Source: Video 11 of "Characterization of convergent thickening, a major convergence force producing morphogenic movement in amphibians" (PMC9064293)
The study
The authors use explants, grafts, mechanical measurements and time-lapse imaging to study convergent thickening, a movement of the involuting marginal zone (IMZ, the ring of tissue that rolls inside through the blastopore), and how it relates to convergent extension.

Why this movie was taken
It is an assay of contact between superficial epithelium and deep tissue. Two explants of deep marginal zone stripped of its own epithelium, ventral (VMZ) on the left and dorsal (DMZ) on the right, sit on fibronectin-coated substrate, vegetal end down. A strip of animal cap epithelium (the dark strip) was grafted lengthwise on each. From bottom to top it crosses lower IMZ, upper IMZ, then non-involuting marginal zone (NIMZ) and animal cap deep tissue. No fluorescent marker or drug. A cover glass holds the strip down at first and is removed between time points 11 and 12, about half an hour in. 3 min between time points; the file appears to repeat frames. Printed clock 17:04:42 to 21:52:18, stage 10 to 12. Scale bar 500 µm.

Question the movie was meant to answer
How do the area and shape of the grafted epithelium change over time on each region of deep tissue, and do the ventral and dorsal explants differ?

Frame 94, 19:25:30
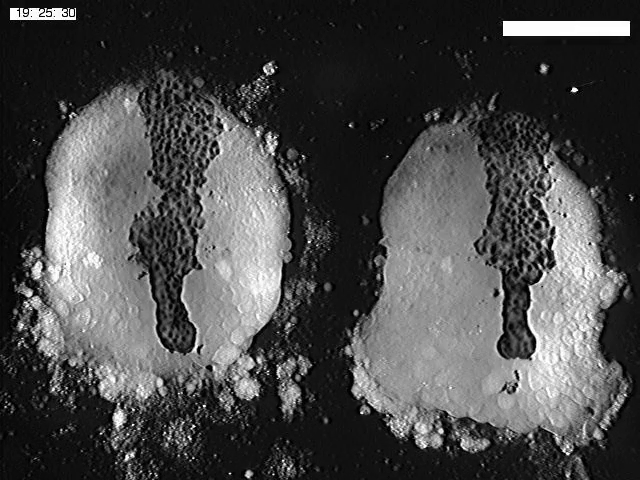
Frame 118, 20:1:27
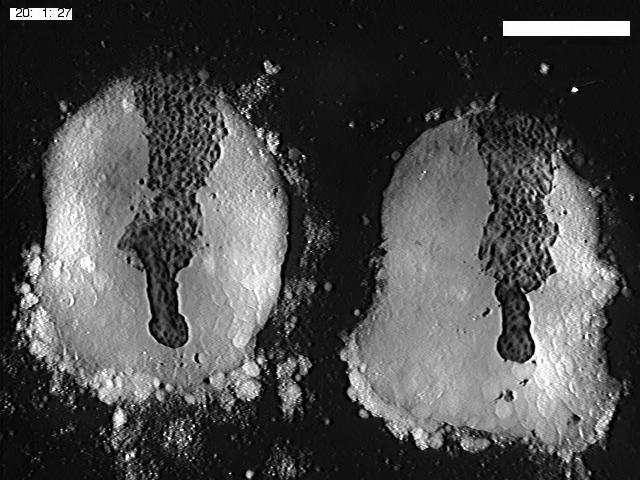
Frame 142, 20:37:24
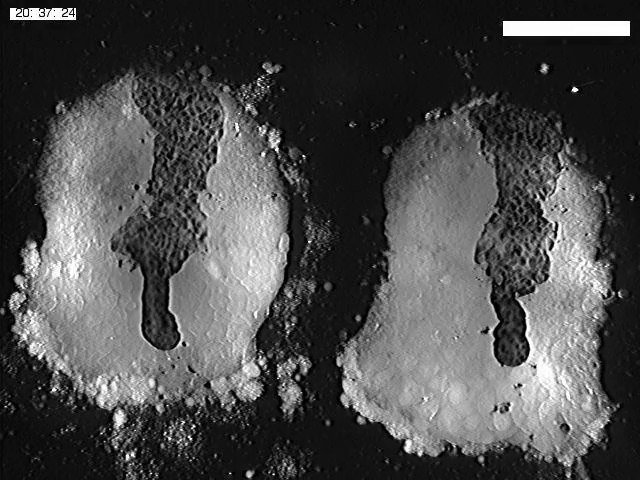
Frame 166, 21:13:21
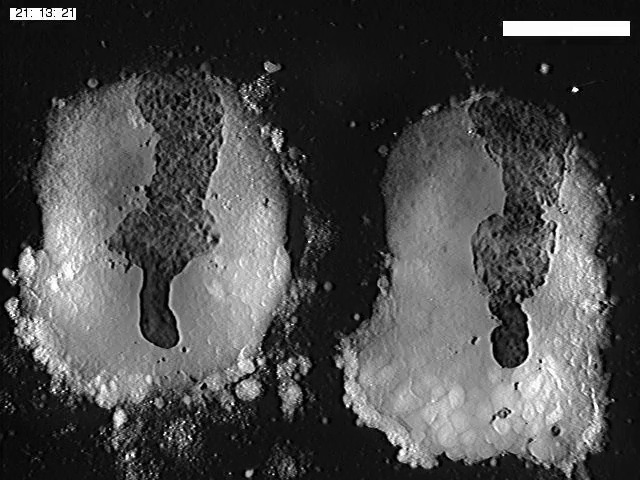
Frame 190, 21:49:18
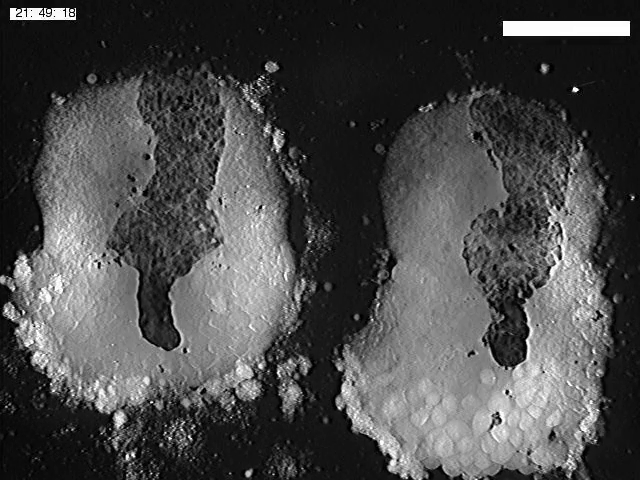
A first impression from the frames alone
Two surface landmarks converge along the axis during supposed dorsal extension. Seen: the epithelial fragment beside the neck and the cell cluster left vegetal to the tip both move vegetally, but the more animal fragment moves faster. By eye from the contact sheets, it travels about 230 µm and the cluster about 135 µm, so their axial separation falls from about 350 to about 255 µm, steadily over 2.4 h. If both ride the deep surface, this patch shortens along the axis, the opposite of local extension, while the explant above the vegetal end also narrows. Inference: surface area is being lost here through thickening, ingression of surface cells, or piling up against the vegetal end, so the net vegetal flow would come from tissue farther animally. My notes treated the flow as possible early extension and missed this gradient. Caveat: the fragments may slip over the deep cells or be dragged by the epithelium.

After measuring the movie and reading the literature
Two tissue markers bunch locally, not everywhere
In one frog-embryo tissue piece two surface markers really draw about 100 µm closer along the body axis as the tissue streams, but a third marker and the deep cells around them show patchy shortening next to lengthening, and whether the deep tissue as a whole shortens there could not be settled.

In the dorsal explant the deep tissue streams vegetally during the last two and a half hours of the movie, carrying shed bits of grafted epithelium. A fragment beside the epithelial neck travels 237 µm while a cluster beyond the tip travels 134 µm, and their axial gap falls from 382 to 280 µm. The observation is confirmed, though the fall occurs in 5 of 8 steps rather than steadily, and drift or repeated frames do not explain it.

The evidence against a patch-wide shortening comes first. The reader said that deep cells keeping their spacing would refute the idea. In bands moving with the landmarks, deep cells to the left keep or increase their spacing in 6 of 7 overlapping windows, and those to the right shorten in 6 of 7. Fixed bands show shortening at one choice of limits and lengthening at others. A third marker between the two shows that one part shortens, from 323 to 145 µm, while the other lengthens, from 59 to 134 µm.

Some local bunching of deep tissue is nevertheless likely. Away from the graft, 2 of 2 pairs of a sheet feature and a large vegetal cell draw closer, although both share one feature because the other three sheet tracks were lost. Below them a pair of large cells moves apart. The fragment outruns its neighbours in 6 of 8 intervals, but the size of any slip is unsettled. High-contrast neighbours travel almost as far as the fragment and low-contrast ones much less, so the deep-cell differential ranges from 0 to 153 µm. The tracker recovers synthetic motion fully.

Lengthening farther animally, at y 240-290, is the steadiest feature of the field in this explant (0.34 then 0.19 per hour), and fits the reader's guess that the stream arises there. In Video 21, the one other dorsal explant measured, the mesoderm lengthens after reversal without a persistent shortening band. Ventral tissue in Video 12 and in this movie does shorten.

The paper (Figure 4) uses this movie for epithelial area. It reports dorsal reversal followed by convergence and extension in naked explants (Figure 5-figure supplement 2). I found no regional axial strain in the passages read or in the papers searched.

I favour uneven strain where a small-celled sheet nears slower large cells. That is seen in one explant. The cause, a barrier effect, thickening or ingression are all untested, and a change of surface slope cannot be excluded. It is a modest regional detail of a known movement.

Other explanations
1. Marker slippage or dragging accounts for most of it (about 20%). For: the fragment outruns the neighbour median in 6 of 8 intervals and the left field does not shorten. Against: high-contrast neighbours move almost as far as the fragment, 226 against 237 µm, although these may include debris; sheet-to-cell pairs away from the graft shorten.
2. Surface loss by convergent thickening or ingression, the reader's inference (about 15%). For: fixed-band area rate at y 290-370 of -0.13 then -0.08/h with weak convergence (exx -0.03 to -0.04/h); ventral tissue also shortens axially. Against: the area result depends on band limits; no thickness data; large cells become visible beside the band.
3. Projection (about 15%): changing surface slope as the vegetal margin spreads alters top-down spacing. For: the vegetal edge advances to about y 475. Against: spot to cluster lengthens. Untestable from above.
4. Drift, duplicated frames or splice: rejected.

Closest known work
Nearest: PMC9064293 (source, opened, passages read). Same: this movie, dorsal reversal to convergence and extension, thickening in the pre-involution IMZ. Left as new: regional axial strain beside the graft, in one explant only.
PMC5896886 (opened, passages read): thickening continues posteriorly while extension spreads anterior to posterior, so regional differences are expected; differs in measuring force, no axial bunching in the passages read.
PMC8553573 (opened, most of text read): head and trunk mesoderm show distinct simultaneous behaviours in one explant on fibronectin, and advancing mesoderm pushes endodermal cells out of focus; differs in stage, preparation and absence of strain.
PMC11360141, PMC10861091, PMC2814847: abstracts only, not opened.

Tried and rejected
Dense flow advected over 96 frames: reproduced landmarks, unreliable in smooth texture. First sparse tracker printed nothing, rewritten. Fixed-band strain: sign depends on limits, so moving bands were added, which went against a patch-wide shortening on the left. Kymographs: vegetal stream visible, no clean convergence. Widths: y 230 from 953 to 906 µm, y 260 from 972 to 886 µm, y 290 flat, frames 94-190; vegetal widths clipped and unused. Automatic speck tracking failed. My earlier conclusion that the fragment slips and doubles the shortening was dropped: the neighbour estimate changes with texture contrast. My earlier claim that tracking is biased slow was also dropped: synthetic shifts were recovered fully, though real texture may not move rigidly.

